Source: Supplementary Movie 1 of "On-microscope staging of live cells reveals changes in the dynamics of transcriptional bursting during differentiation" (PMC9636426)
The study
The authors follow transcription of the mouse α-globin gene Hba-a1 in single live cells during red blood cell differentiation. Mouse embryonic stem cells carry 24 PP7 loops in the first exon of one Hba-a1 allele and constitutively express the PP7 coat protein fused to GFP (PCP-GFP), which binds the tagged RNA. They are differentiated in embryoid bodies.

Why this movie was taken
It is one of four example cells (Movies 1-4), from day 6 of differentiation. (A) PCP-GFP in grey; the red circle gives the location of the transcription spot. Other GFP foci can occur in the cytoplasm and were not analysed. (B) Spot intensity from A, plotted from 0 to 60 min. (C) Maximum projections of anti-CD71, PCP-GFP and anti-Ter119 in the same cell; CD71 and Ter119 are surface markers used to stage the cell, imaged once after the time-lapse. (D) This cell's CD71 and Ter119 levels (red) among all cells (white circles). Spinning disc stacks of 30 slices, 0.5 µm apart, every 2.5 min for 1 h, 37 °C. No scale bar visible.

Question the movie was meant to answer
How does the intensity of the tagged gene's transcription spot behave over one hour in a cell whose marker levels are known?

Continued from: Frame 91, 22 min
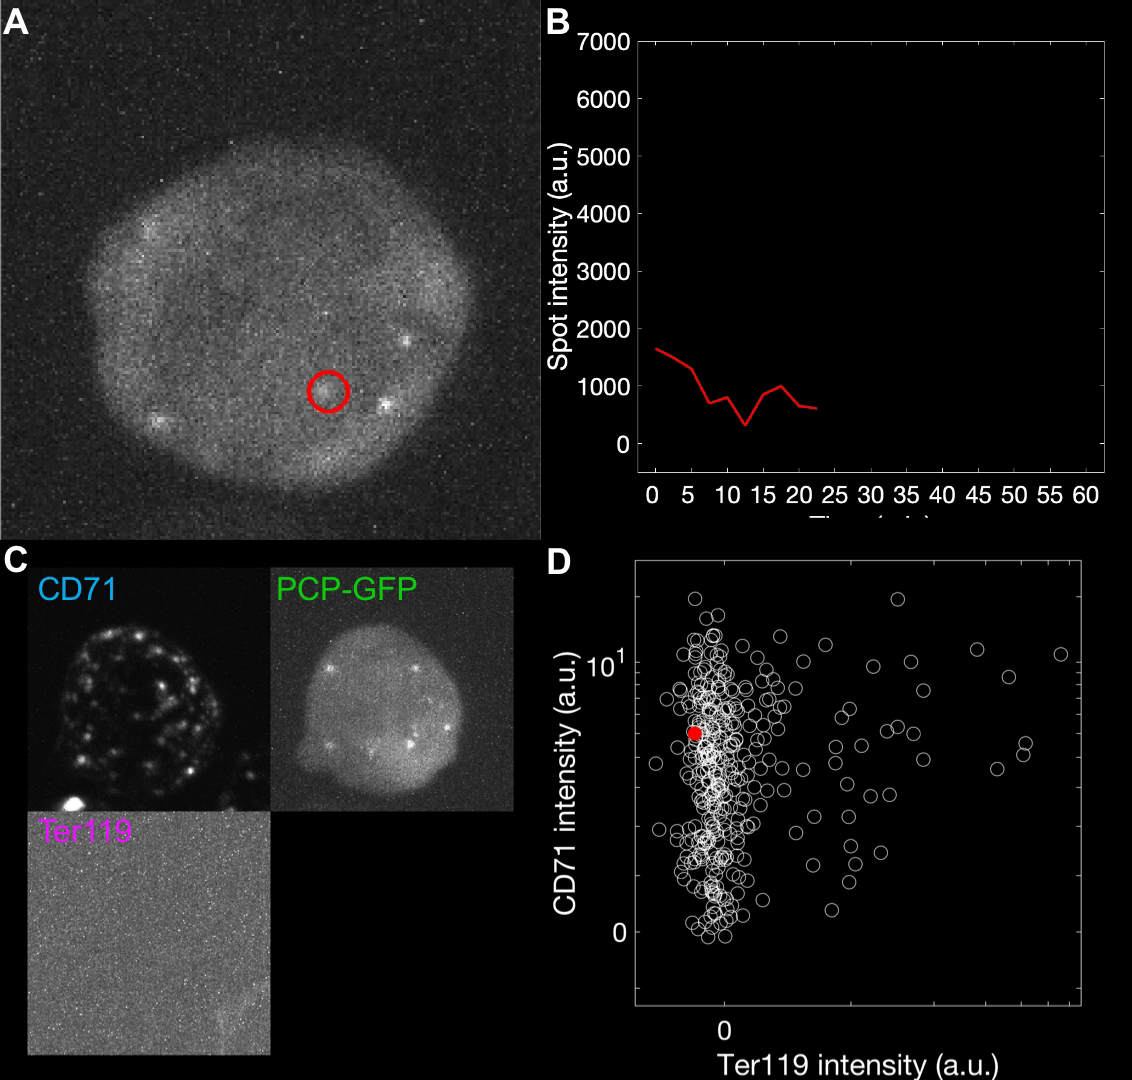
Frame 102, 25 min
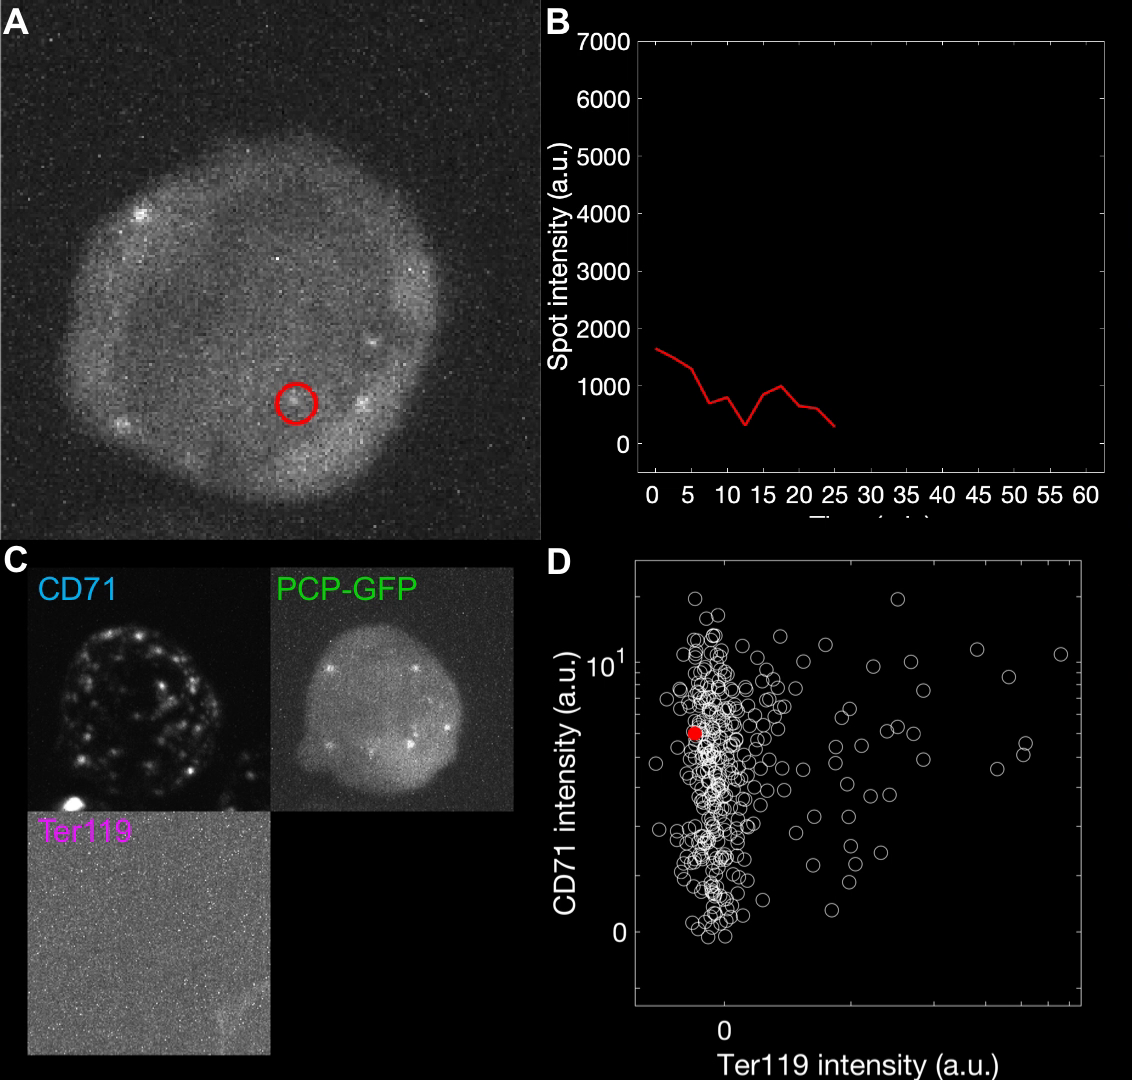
The tagged allele has again lost nascent RNA, so fewer new polymerases have probably started since the last sample. Spot intensity halves from about 600 to 300, matching the 12.5 min low, while the PCP-GFP point dims by about a third. The last note's "levelled off" was therefore premature: the trace has fallen at every step since 17.5 min. A second low, reached through successive falls, makes the first look less like one poor measurement and more like a real gap between small rounds of initiation, though each step is still close to the scatter.

The faint point still stands clearly above the nuclear background, so some RNA probably remains on the gene: RNAs still awaiting release, or the product of an occasional new polymerase. General loss of PCP-GFP is unlikely, because the cytoplasmic focus across the nucleus brightens again while the diffuse signal holds. If the gene is only pausing, the spot should recover as it did after 12.5 min.

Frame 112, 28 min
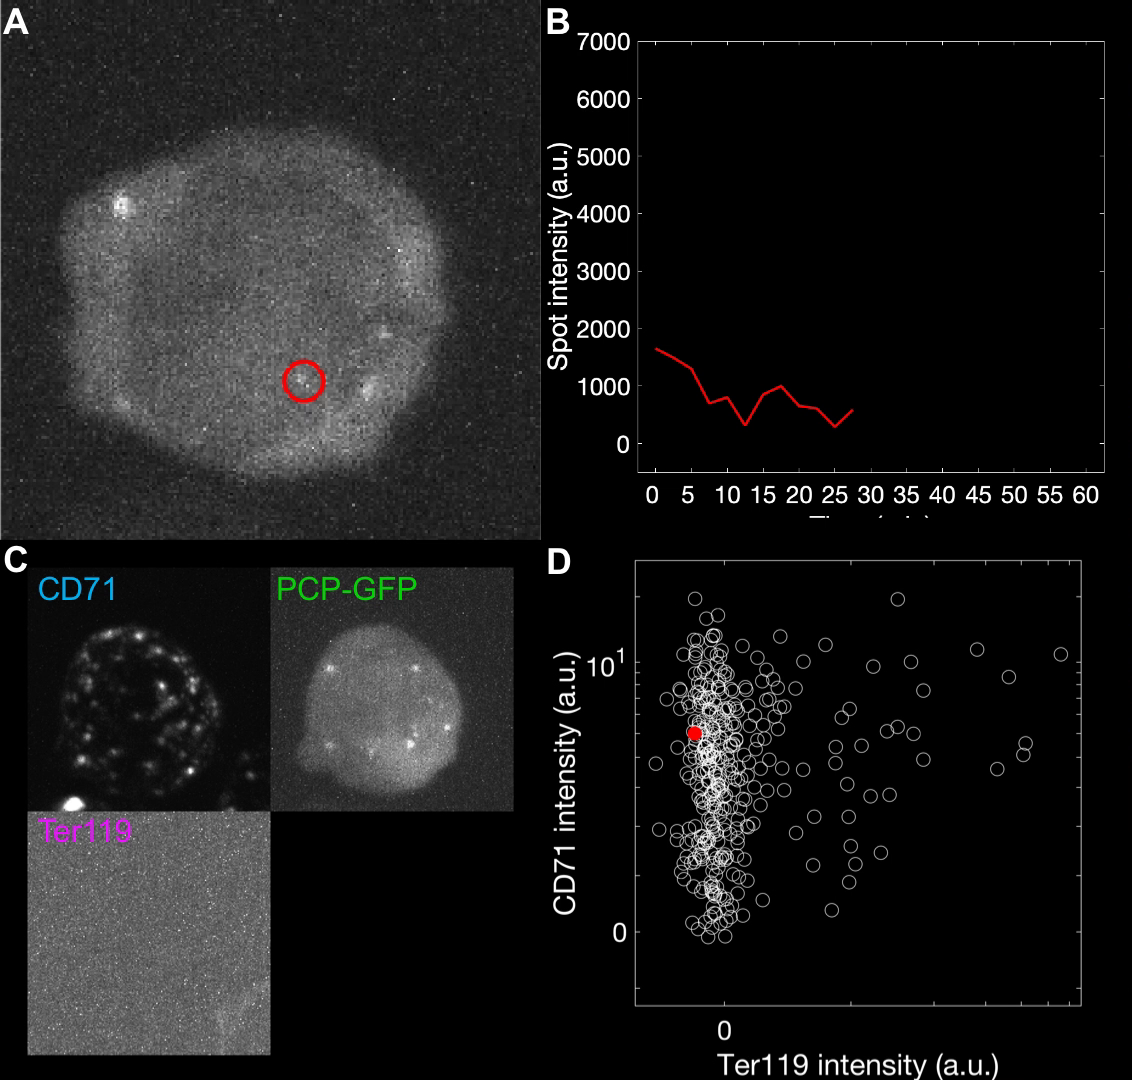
The tagged allele has at most begun making RNA again at a low rate. Spot intensity climbs from about 300 to 600, back to its 22.5 min level, but the PCP-GFP point at the site is no brighter than at 25 min. The site clearly still holds RNA, and keeping even a constant amount would need a polymerase or two to have started since the last sample, unless the RNAs already there are slow to leave. The measured rise itself is only about half the size of the rebound after 12.5 min and within the earlier scatter, so noise could produce it.

Both lows have now lasted a single sample. Any real gaps in initiation were therefore probably shorter than about 5 min, and sampling every 2.5 min cannot resolve them well. Sparse, irregular initiation explains the record since 7.5 min as well as distinct small bursts do.

The cytoplasmic focus across the nucleus stays bright while another in the rim fades as the cell outline changes, again fitting movement through focus better than export.

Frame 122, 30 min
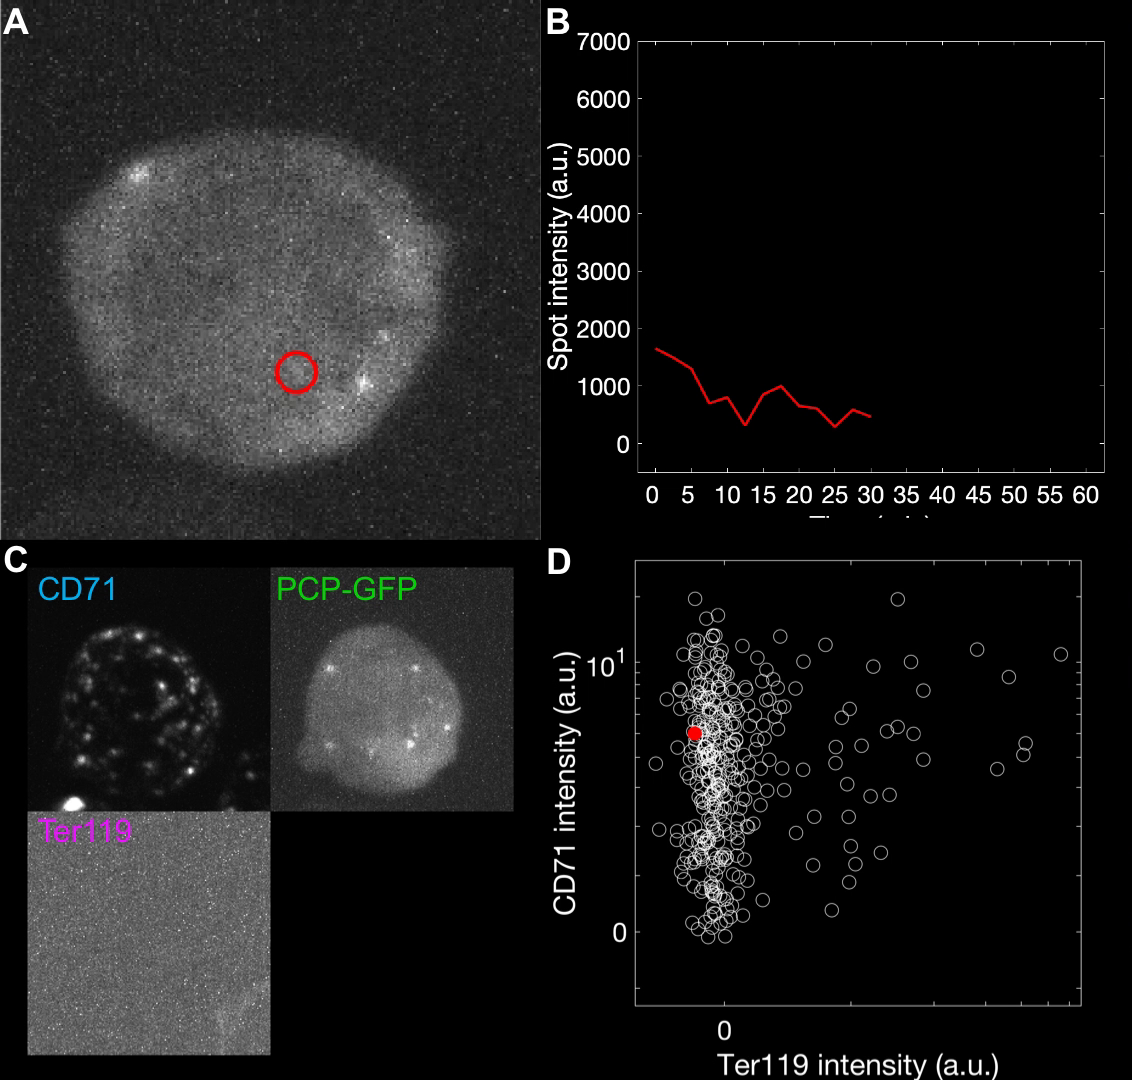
The tagged allele is losing nascent RNA again, so at half an hour it is either making very little or is briefly silent. Spot intensity slips from about 600 to 475, within the earlier scatter, but PCP-GFP at the site loses more, dimming by about 40% to a faint haze only just distinguishable from the surrounding nucleus. Unlike the recovery after 12.5 min, which climbed for two samples to about 1,000, the small rise at 28 min stalled at once. The trace and the visible focus no longer agree closely: a clearer point was present at 25 min with a reading near 300. Single values in this low range are therefore a poor count of RNAs, and the direction over several samples says more.

PCP-GFP itself is not running out, since the diffuse signal holds and a cytoplasmic focus near the gene sharpens. The one across the nucleus dims slightly and shifts as the cell becomes rounder, again fitting movement.

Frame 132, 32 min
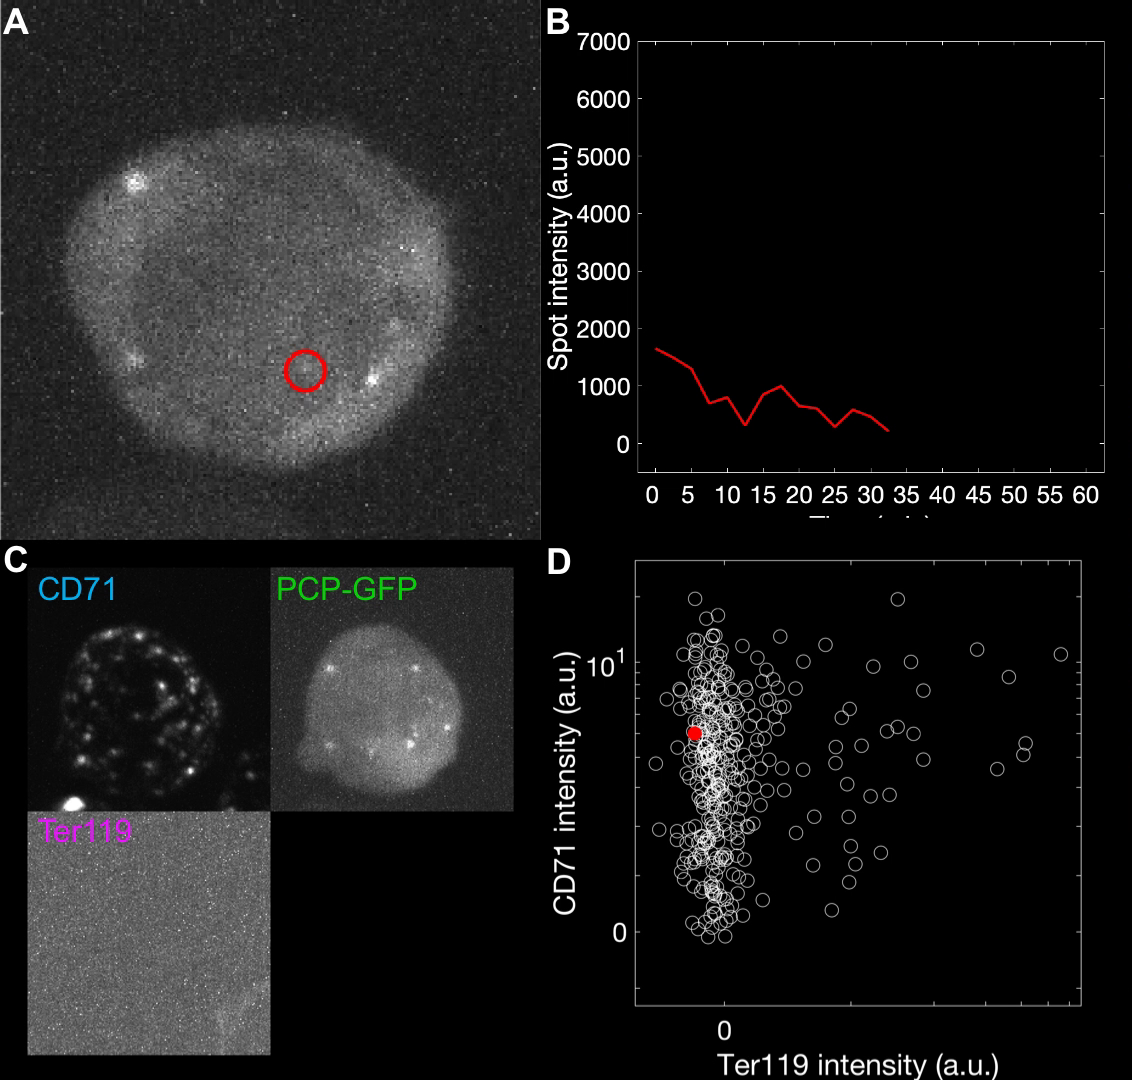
The tagged allele is probably starting few or no new transcripts for the moment. Spot intensity falls from about 475 to 225, the lowest value so far, after two successive drops. Losing half the signal in one step is somewhat less than a complete stop would give if RNAs wait a couple of minutes for release, so the last RNAs may be leaving while an occasional new one is made. A very faint PCP-GFP point can be made out at the site, about as bright as at 30 min although the measured value is lower, so at this level neither image nor number separates one RNA from none.

The longer trend is firmer than this step: the spot averaged about 1,500 over the first 5 min, roughly 700 from 7.5 to 20 min, and about 450 since. Initiation has therefore become rarer over half an hour, with weak, irregular returns rather than a clean on-off switch.

Bleaching still explains this poorly, because the cytoplasmic focus across the nucleus brightens and another appears in the rim, probably by moving into focus.

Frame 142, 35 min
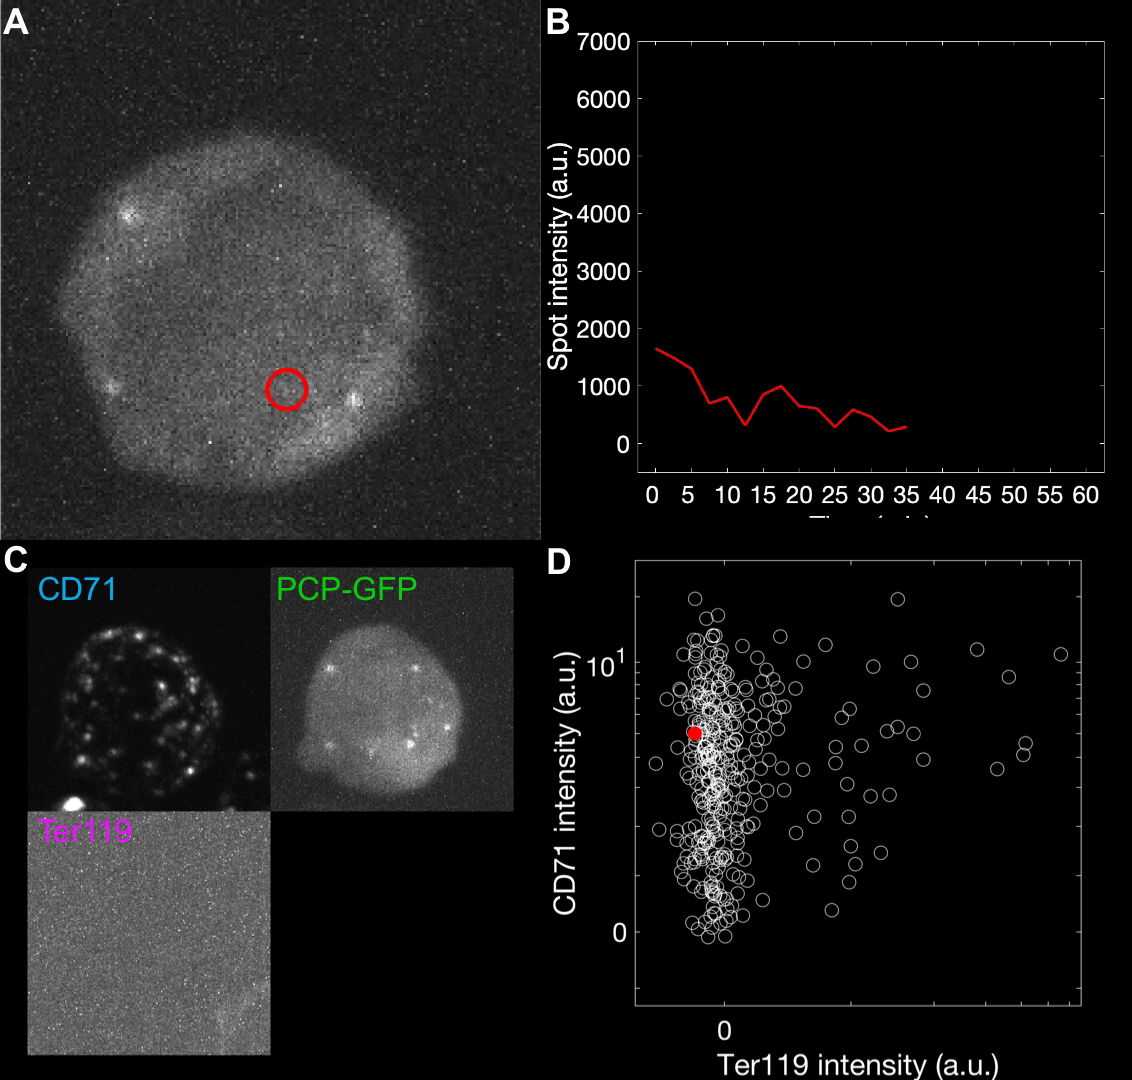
The tagged allele has stayed close to silent for a second sample. Spot intensity moves only from about 225 to 300, far less than the earlier scatter, and the very faint PCP-GFP point of the last sample is gone: no focus can be told from the nuclear background at the site. The previous lows, at 12.5 and 25 min, were each followed by a rise of about 300 or more within one step and kept a visible focus; this one does neither. If RNAs stay at the gene for roughly 3 min, an empty-looking site also means that little was started in the minutes before, so initiation has probably been absent or very rare for at least that long. This is the best candidate so far for a true off period, although a single RNA could still be hidden in the background.

The three main cytoplasmic foci remain, two of them somewhat dimmer, so the coat protein can still form visible foci. Their dimming as the cell shifts again fits movement. Whether the gene is pausing or staying off depends on the coming samples.

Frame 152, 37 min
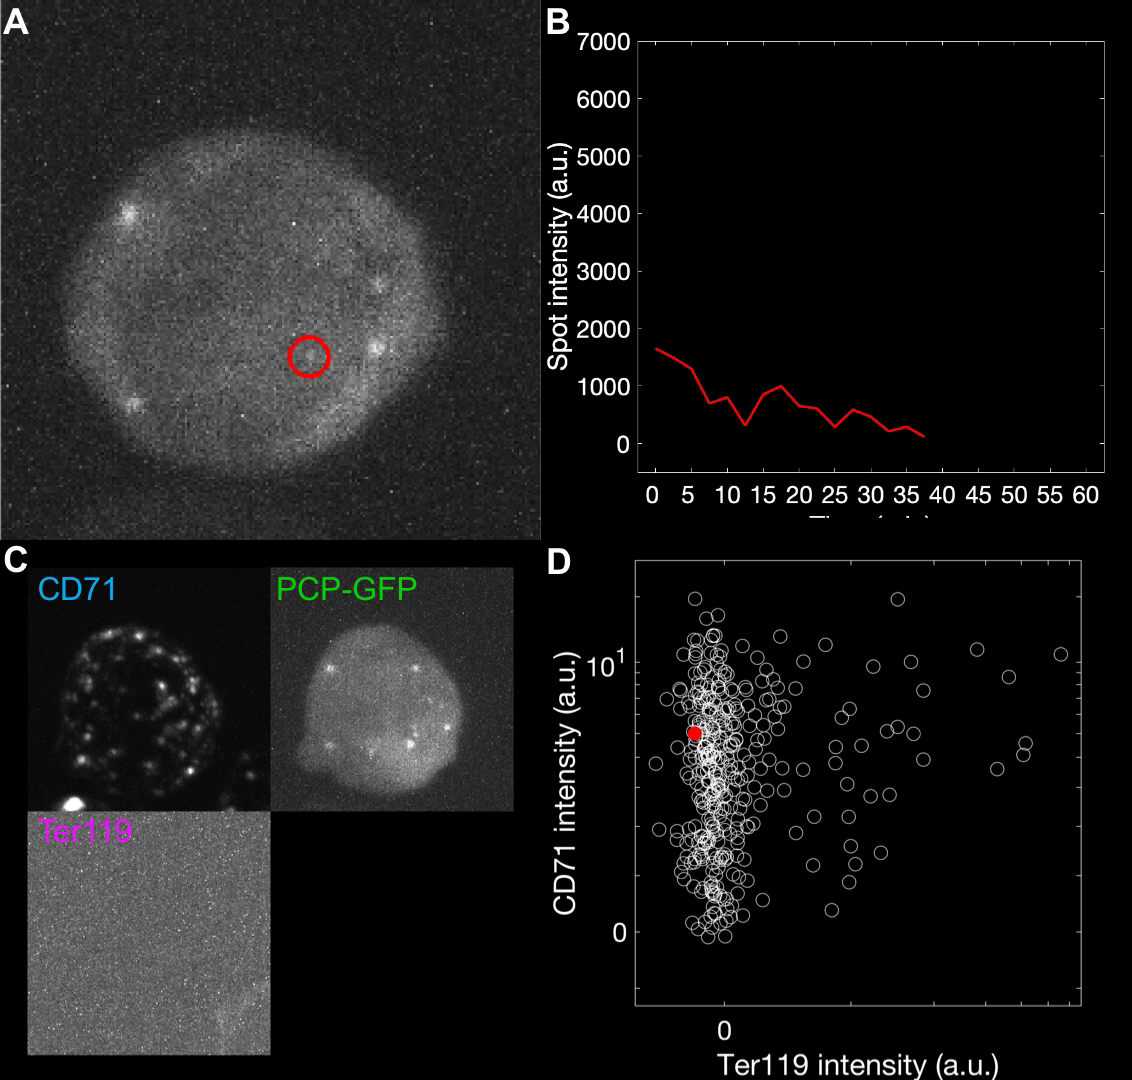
The tagged allele remains at most barely active for a third sample, strengthening the case for a quiet spell rather than a short gap. Spot intensity slips from about 300 to 125, a new minimum, and has stayed at or below 300 for about 5 min. In that time release alone should leave fewer than a tenth of the earlier RNAs, if they wait about 2 min to leave as in the β-globin reporter. The earlier lows had rebounded within one step.

Complete silence is not proven, because a very faint PCP-GFP point is visible at the site, clearer than at 35 min although the reading is lower. As the site looked empty one sample ago, a single newly started RNA is a possible source; background fluctuation is another.

The gene and the cytoplasmic foci beside it and across the rim shift in roughly the directions expected if the whole cell turned. Another rim focus appears, probably by that movement, since the gene is making too little RNA to suggest new export.

